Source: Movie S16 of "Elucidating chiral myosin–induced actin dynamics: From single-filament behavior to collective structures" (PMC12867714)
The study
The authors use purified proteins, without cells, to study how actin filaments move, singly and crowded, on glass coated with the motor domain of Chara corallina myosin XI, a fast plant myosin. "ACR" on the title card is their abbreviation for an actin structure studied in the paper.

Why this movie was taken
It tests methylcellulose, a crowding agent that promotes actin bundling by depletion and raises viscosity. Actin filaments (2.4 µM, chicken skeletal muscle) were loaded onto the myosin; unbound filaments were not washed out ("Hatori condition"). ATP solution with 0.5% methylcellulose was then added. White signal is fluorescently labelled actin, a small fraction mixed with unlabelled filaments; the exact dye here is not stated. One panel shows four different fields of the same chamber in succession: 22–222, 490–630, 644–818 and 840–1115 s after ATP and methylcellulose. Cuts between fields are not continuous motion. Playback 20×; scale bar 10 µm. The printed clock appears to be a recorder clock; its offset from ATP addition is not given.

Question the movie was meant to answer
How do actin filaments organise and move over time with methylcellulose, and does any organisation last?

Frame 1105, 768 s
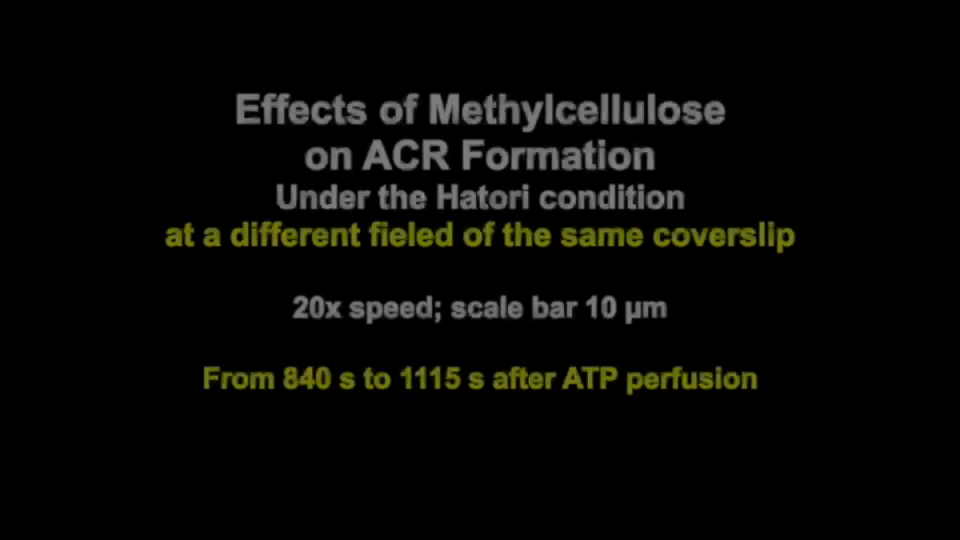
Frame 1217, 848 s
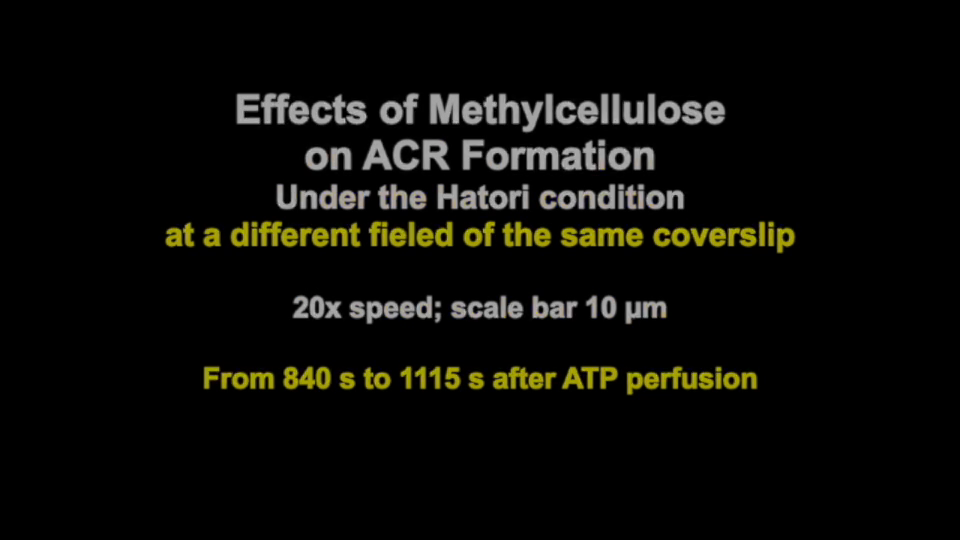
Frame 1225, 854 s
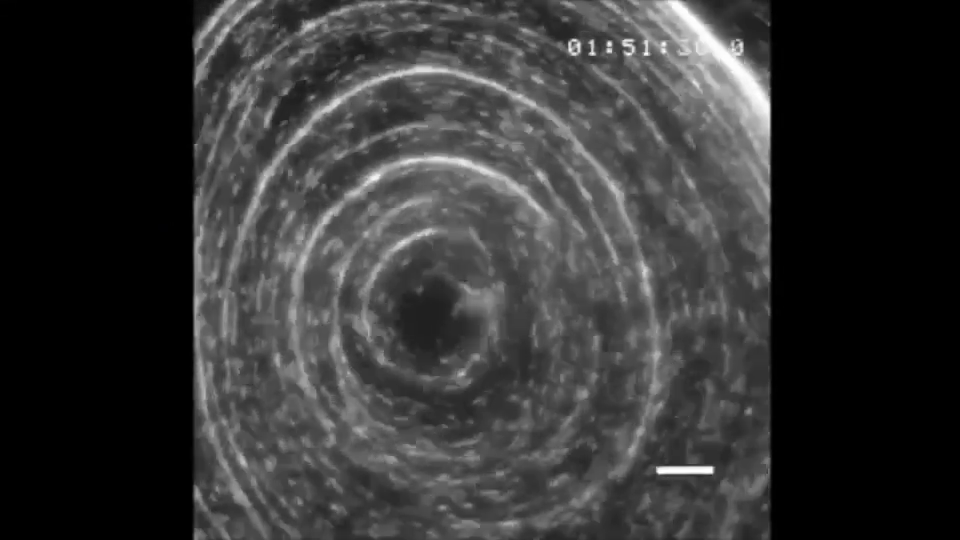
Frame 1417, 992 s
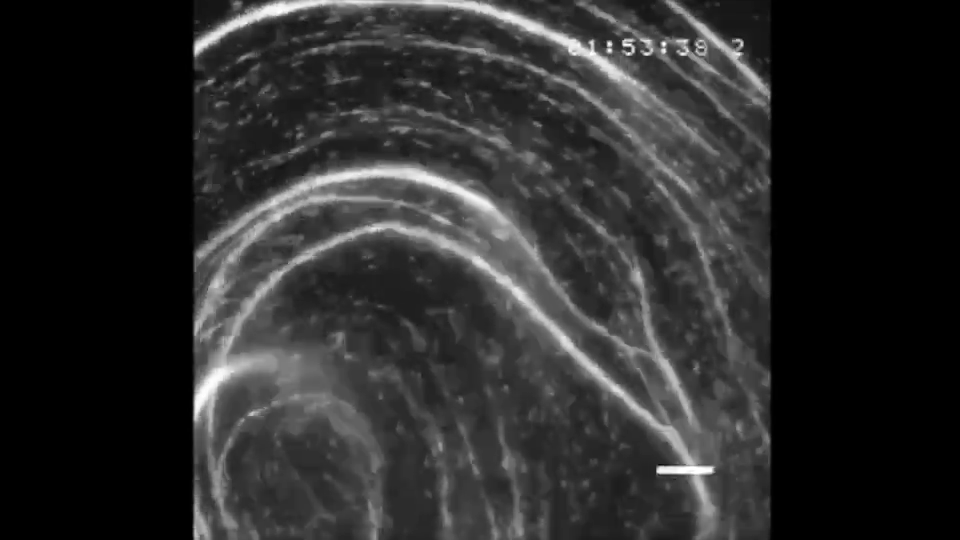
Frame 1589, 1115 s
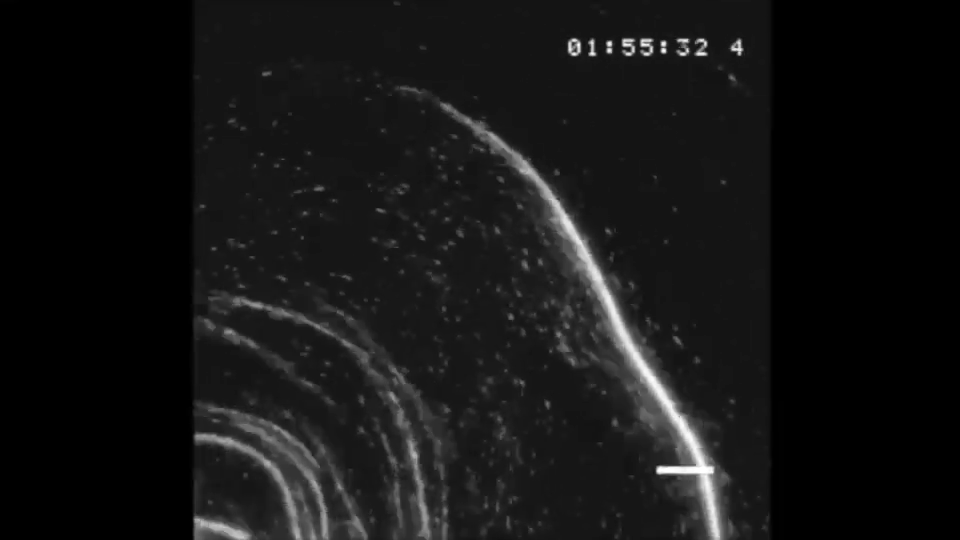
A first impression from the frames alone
An S-shaped strand divides the core, then the vortex re-forms off centre. Seen: a short hooked strand appears in the bare core near 896 s. By 927 s a strand runs from the inner ring across the core in a yin-yang shape. By 959 s the inner circuit is open and a smaller ring turns below and to the left. Inference: geometrically this resembles a full vortex defect splitting into two half-defects. A polar, one-way stream should resist that, because the crossing strand must meet the far side against the flow. The reported hairpin fits that conflict. One half could become the new centre while the other is swept out.

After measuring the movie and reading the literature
Stray actin bundle cuts across a vortex core
In one of three rotating actin vortices, a bundle peeled inward from the inner ring, its front crossed the empty centre and joined the far side with the flow, and a smaller ring then formed off centre while other bundles left the vortex.

Two limits first. Filament direction inside the crossing strands could not be measured, and nothing here tests cause. The full sequence was seen once, in 1 of 3 vortex fields.

The event itself is real. In the fourth field a large actin vortex turns clockwise, its pattern moving at 2.7-2.8 um/s at every radius tested. Its bare core is then invaded, the inner ring opens, and a smaller ring turns down and to the left. The centre had shifted only about 4 um during the crossing; most of the later movement, to about 31 um, came after bundles ran out of the vortex, and may involve a second new ring.

Two strands invade, not one. The first leaves the upper-left inner ring and extends down across the core. The second makes the yin-yang picture: the bright inner bundle turns sharply inward at upper right and its front crosses to the lower left. The ring bundle then runs on past the kink, as if a railway point had been switched. The severed piece continues, turns clockwise and closes into a small ring.

The first reader expected the strand to meet the far side against the flow. The moving front shows otherwise: at the lower left it turns right, the way the ring streams. The kink is at the departure point and has the vortex's own handedness. In the three yin-yang frames measured, the lower-right lobe has winding 0 and a loop round the core keeps one full turn; the upper-left lobe is weakly resolved, and a wider loop read a half turn at finer smoothing. For about 2-4 s during the first strand one end does read as a clear half defect. A polar U-turn looks the same in an orientation map, so this neither proves nor fully excludes splitting. Direct matching along the strands gave no usable direction, and for the first strand leaned slightly the other way.

A strand entered the core in 3 of 3 vortex fields of this movie, with three outcomes: one broke up, one survived, one formed a ring off centre. So crossing alone does not destroy a vortex. Of four other movies opened, one shows curling strands inside rings; none shows the full sequence, though three were viewed only coarsely.

The paper reports that these vortices break up within minutes and new ones form elsewhere, and blames depletion bundling. Two panels of Fig. S10 show core strands without comment. The nearest other paper opened describes polar actin streams merging through transient half defects in vesicles. What remains new is a detailed record of one core being crossed and reorganised: a detail of a reported instability, of modest interest.

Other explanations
1) Splitting into two half defects, about 12%. For: at 1294-1297, with strand A along the core's long axis, the upper-left end reads +0.5 at coherence 0.31-0.42; the other end +0.5 but at 0.04-0.07; total +1. At 1318-1327 the upper-left end also reads +0.5, at only 0.02-0.03. Against: clear for about 2-4 s and at one end only; undisturbed dark cores give spurious half pairs; not the layout at 1318-1324. A polar U-turn has the same local director. 2) Polarity conflict at the far side, about 6%. For: strand polarity not directly measured. Against: the front turns with the ring there; the kink is at the departure point. 3) Strand above the ring without effect, or incidental to an opening caused elsewhere, about 13%. For: haze at bundle ends; field 3 survived its strand; centre moved mostly afterwards. Against: strand B is continuous with the ring, and the ring bundle changes path as the strand is cut off. 4) Stage drift or splice, about 2%: clock continuous, ring deforms rather than only translating; drift not tested during the event.

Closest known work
Nearest opened, after the source: PMC9095588 (passages), actin gliding inside vesicles. Same: polar streams, vortices, and merging streams that make a transient +1/2 defect which sorts polarity. Different: sphere, no chiral core crossed by its own bundle. PMC12867714 (source, opened): same vortices and their break-up; not how a core fails. Left as new: one frame-by-frame record of a bundle diverting across a core and curling into an off-centre ring. Abstracts only, not opened: PMC9894751 (half defects in passive actin steer gliding microtubules), PMC13325512 (polar order prevents core splitting in a liquid crystal), PMC2443286 (methylcellulose bundles actin). Search tool coverage was poor and the last search was refused, so absence from print is not shown.

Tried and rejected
Fine-scale defect map: worked on synthetic +1 and two-half textures but filled real dark cores with spurious half pairs, even in undisturbed frames. Block-matching flow: only 65-74% clockwise where rotation is plain, so not used for polarity. Matching along the strands: could not tell direction; it found 2.2-2.7 um/s downward flow in the right-hand speckled stream but failed on the left ring in 2 of 5 frames. Chord lags: positive in 9 of 12 intervals, slightly negative or zero in the last 3 as the piece curled away. Loop windings away from the yin-yang frames were unstable: +0.5 at 95 px, finer smoothing, in 1300-1303 and 1339, -0.5 to +0.5 at 1351 as the vortex opened. Static-speck search gave no usable marks. Scripts 21 and 26 crashed. A drift test during the event, a synthetic check of the centre fit and single-filament tracking were not done: too few calls remained, and 2 s sampling limits the last.

